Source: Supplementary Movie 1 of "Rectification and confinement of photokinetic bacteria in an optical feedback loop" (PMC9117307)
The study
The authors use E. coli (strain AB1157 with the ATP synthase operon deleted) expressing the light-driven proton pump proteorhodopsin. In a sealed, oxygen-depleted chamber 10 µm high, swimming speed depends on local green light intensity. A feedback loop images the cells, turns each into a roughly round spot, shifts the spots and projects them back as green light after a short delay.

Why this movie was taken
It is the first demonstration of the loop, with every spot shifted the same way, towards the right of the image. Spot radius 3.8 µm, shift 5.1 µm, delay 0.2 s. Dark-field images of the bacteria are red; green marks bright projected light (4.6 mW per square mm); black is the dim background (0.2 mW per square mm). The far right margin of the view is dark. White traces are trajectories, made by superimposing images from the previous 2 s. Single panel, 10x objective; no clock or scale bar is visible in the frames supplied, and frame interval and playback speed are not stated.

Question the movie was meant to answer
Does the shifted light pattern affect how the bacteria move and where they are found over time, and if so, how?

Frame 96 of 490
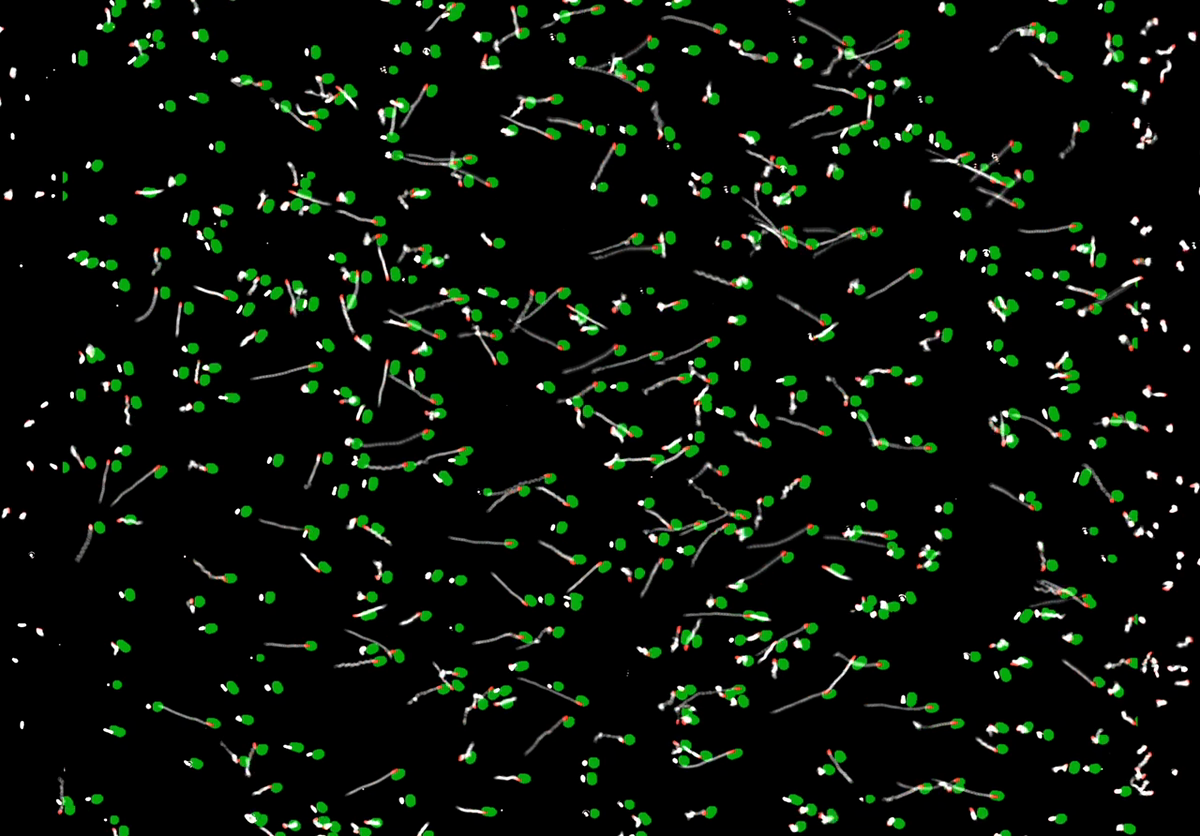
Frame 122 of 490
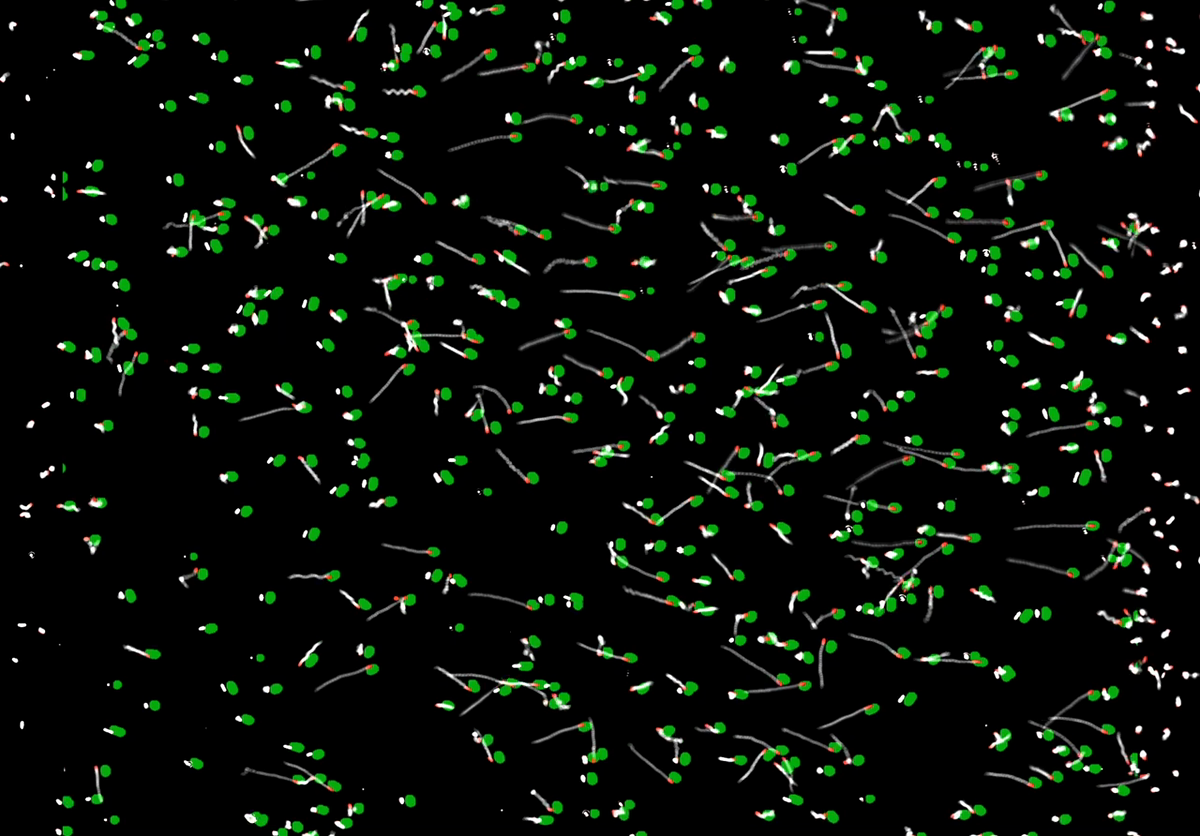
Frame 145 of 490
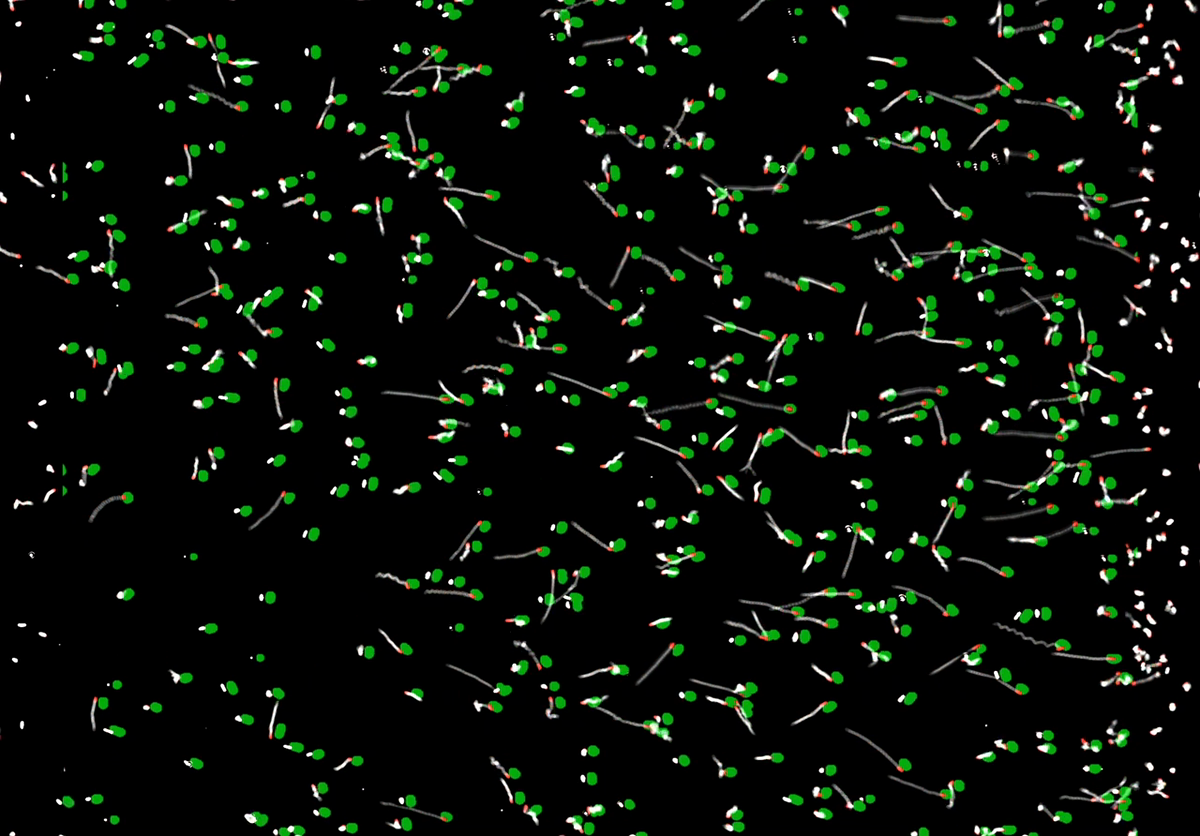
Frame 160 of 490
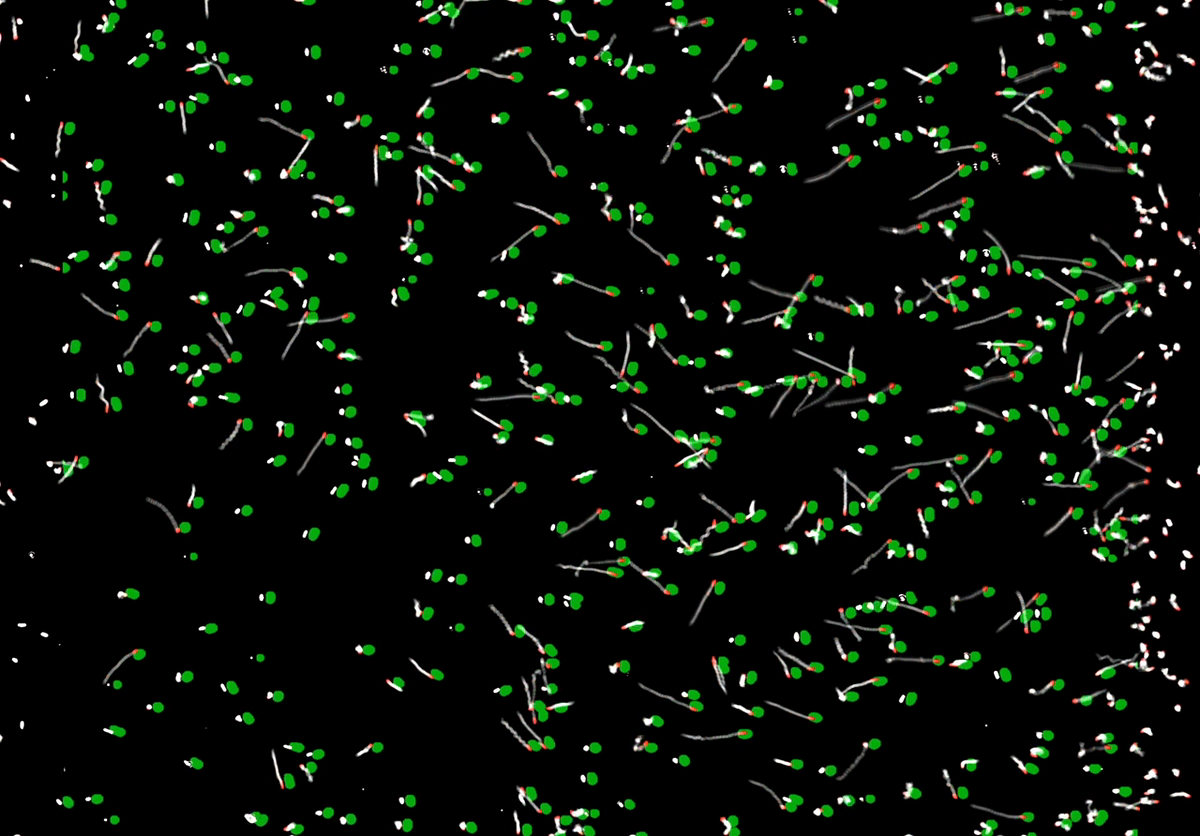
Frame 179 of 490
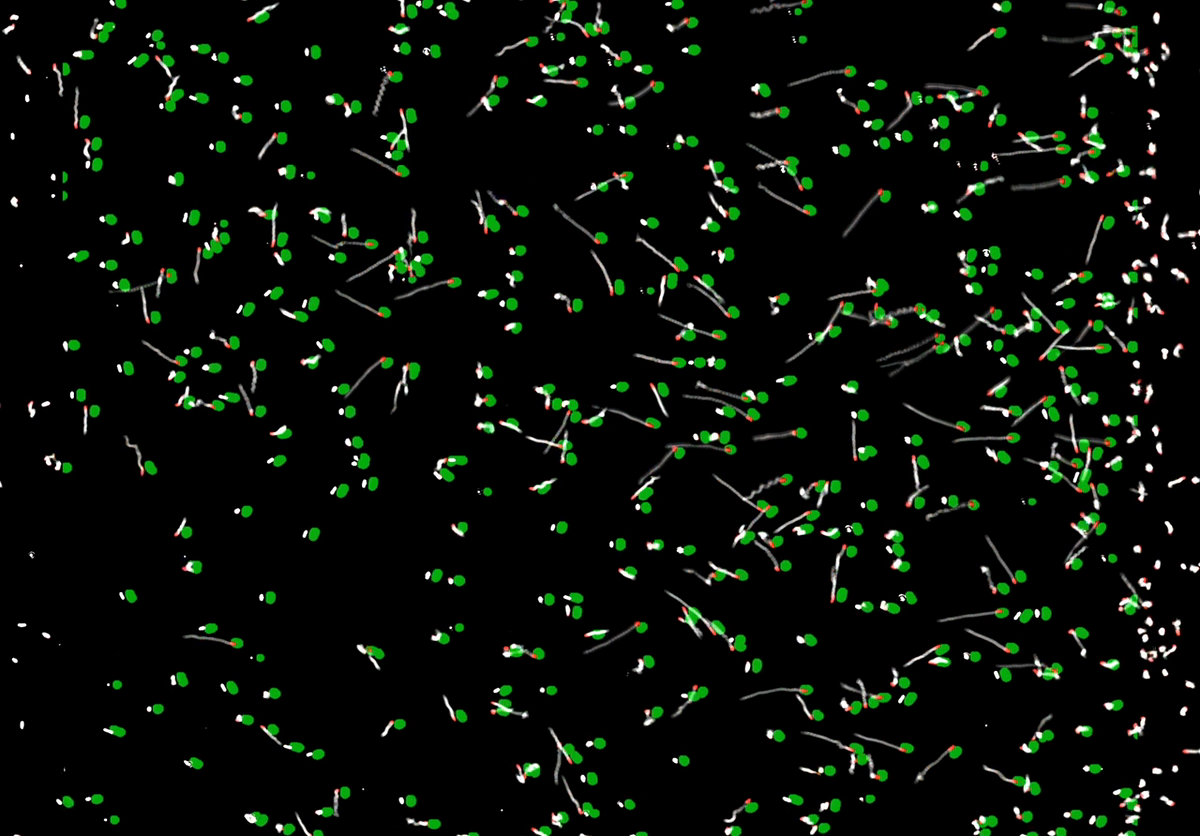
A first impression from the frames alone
Transport builds a heading imbalance that opposes it: slow leftward cells come to outnumber fast rightward cells by about the amount needed to cancel the flow. Frames show rightward headings dominating near frame 122, then leftward headings taking over, while rightward cells stay faster. Around frame 435 my notes give about 3 leftward to 2 rightward swimmers, at about 7 against 11 µm/s. These two ratios nearly cancel. Established reasoning: in a blocked one-dimensional run-and-tumble system, zero flux requires density times speed to match in the two directions, so the slower heading must be more abundant. Inference: the cells reach a blocked steady state with a net polarity against the drift, without steering or alignment. At the end the leftward excess (about 30% against 17%) exceeds the speed ratio of about 1.4, so the system may overshoot into return flow.

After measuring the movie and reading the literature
Light-driven bacterial flow stalls as fast cells drain
In one movie of bacteria made to swim fast to the right and slowly to the left by light in a patch with dark edges, the net rightward flow fades from the left edge onwards within about 70 seconds, leaving more slow leftward cells than fast rightward ones so that, over the whole patch, the two streams roughly cancel.

What could not be tested comes first. This is one movie of 98 s, with no repeat, no reversed shift and no feedback-off control; the other three movies cannot be tracked. Cause and steady state are inferred.

Each bacterium's light spot is thrown to its right, so rightward swimmers sit in light and swim fast while leftward swimmers stay dim and slow. The first reader proposed that transport builds a heading imbalance that cancels it. I tracked moving cells through all 490 frames: 4,725 tracks.

The observation holds. Early, rightward swimmers dominate, 149 to 52 per frame, at 12.2 against 5.6 µm/s. Late, leftward swimmers dominate, 82 to 59 and then 73 to 47, at about 7.3 against 10.5 µm/s. The rightward/leftward flux ratio falls from 6.2 to 1.07 (0.81-1.37; 381 tracks) and 0.89 (0.66-1.17; 321 tracks). Line crossings agree. Overshoot is within error. Balance holds for the whole field, but only 5 of 10 position bins balance in the last window.

The velocity cloud shifts left, which could mean flow, but compact non-swimmers do not drift. Spot offsets are constant. Undercounted slow cells could account for all of the early rightward majority, but that bias opposes the late leftward one.

The interpretation is partly right. Zero flux with unequal speeds requires more slow cells, so matching the two ratios is bookkeeping; the flux collapse is the evidence. At 188-373 µm the flow dies because rightward cells drain while leftward flux changes little. Only towards the right margin does leftward flux rise 2.7- to 4.6-fold. Half-decay runs left to right in 8 of 8 interior bins at about 14 µm/s; the two edge bins do not follow.

Several results go against a simple blocked state. Motile numbers keep falling. The density profile is about 390 µm long where the paper's formula gives about 25 µm at its stated tumbling rate. Leftward cells speed up over the movie; in the few tracks with both headings the speed ratio stays near 1.8 while both speeds rise, so sorting and a real speed change both remain possible.

The source paper already contains the central idea: its zero-flux theory and Supplementary Fig. 2 show orientations biased against the drift, in theory and simulation. In what I read it neither measures headings in cells nor mentions that Movie 1's flow stalls.

Verdict: a real effect in one movie, largely expected. The additions are the measurement in living cells and the left-to-right fade.

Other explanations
1. Leftward fluid flow late. For: velocity cloud shifts left 2-3 µm/s. Against: compact non-swimmers show mean vx between -0.03 and +0.05 µm/s, and right-margin mean vx does not turn leftward. Limit: a check keeps only compact trails, so it would drop strongly advected objects, though the count of slow movers stays 143-249 per window. 4%.
2. Feedback weakening. For: population speed ratio falls 2.2 to 1.4. Against: drawn spot offsets constant; ratio within turning tracks constant (few tracks); left-to-right order not expected. True light intensity is not recorded in a binary overlay. 7%.
3. Tracking bias against slow cells. Inflates the early rightward majority, possibly all of it. Works against the late leftward majority and does not make the crossing result. As the whole explanation 3%.
4. Heading bias through light or energy taxis (changed tumbling). Could explain early rightward excess. Untested. 10% as a contributor.
5. Unfinished transient: returning cells from the right margin rather than a blocked steady state. Not separable in 98 s; compatible with the main explanation.

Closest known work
PMC9117307 (source, opened): nearest. Same polarity against the drift in zero-flux theory and simulation. Left as new: measured heading and flux balance in living cells, in one movie, and the left-to-right fading of the current.
PMC11203161 (opened, passages): 1D run-and-tumble theory with different left and right speeds; residual current when free, vanishing when confined. Same principle, no experiment.
Listing only, not opened: PMC6092124, PMC5823856, PMC6534614 (density set by place-dependent speed, not direction-dependent).
From memory only, a lead: Schnitzer 1993; Tailleur & Cates 2008.

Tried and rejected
Fluid drift: none seen in compact non-swimmers. Changing spot offset: constant. Splice or duplicate frames: none. Speed threshold: same at two thresholds. Symmetric fading from both edges (the reader's refuter): rejected, the fade runs left to right. Overshoot into return flow: not established. Bin-by-bin cancellation: not shown, 5 of 10 bins. Repeat in Movies 2-4: untestable.

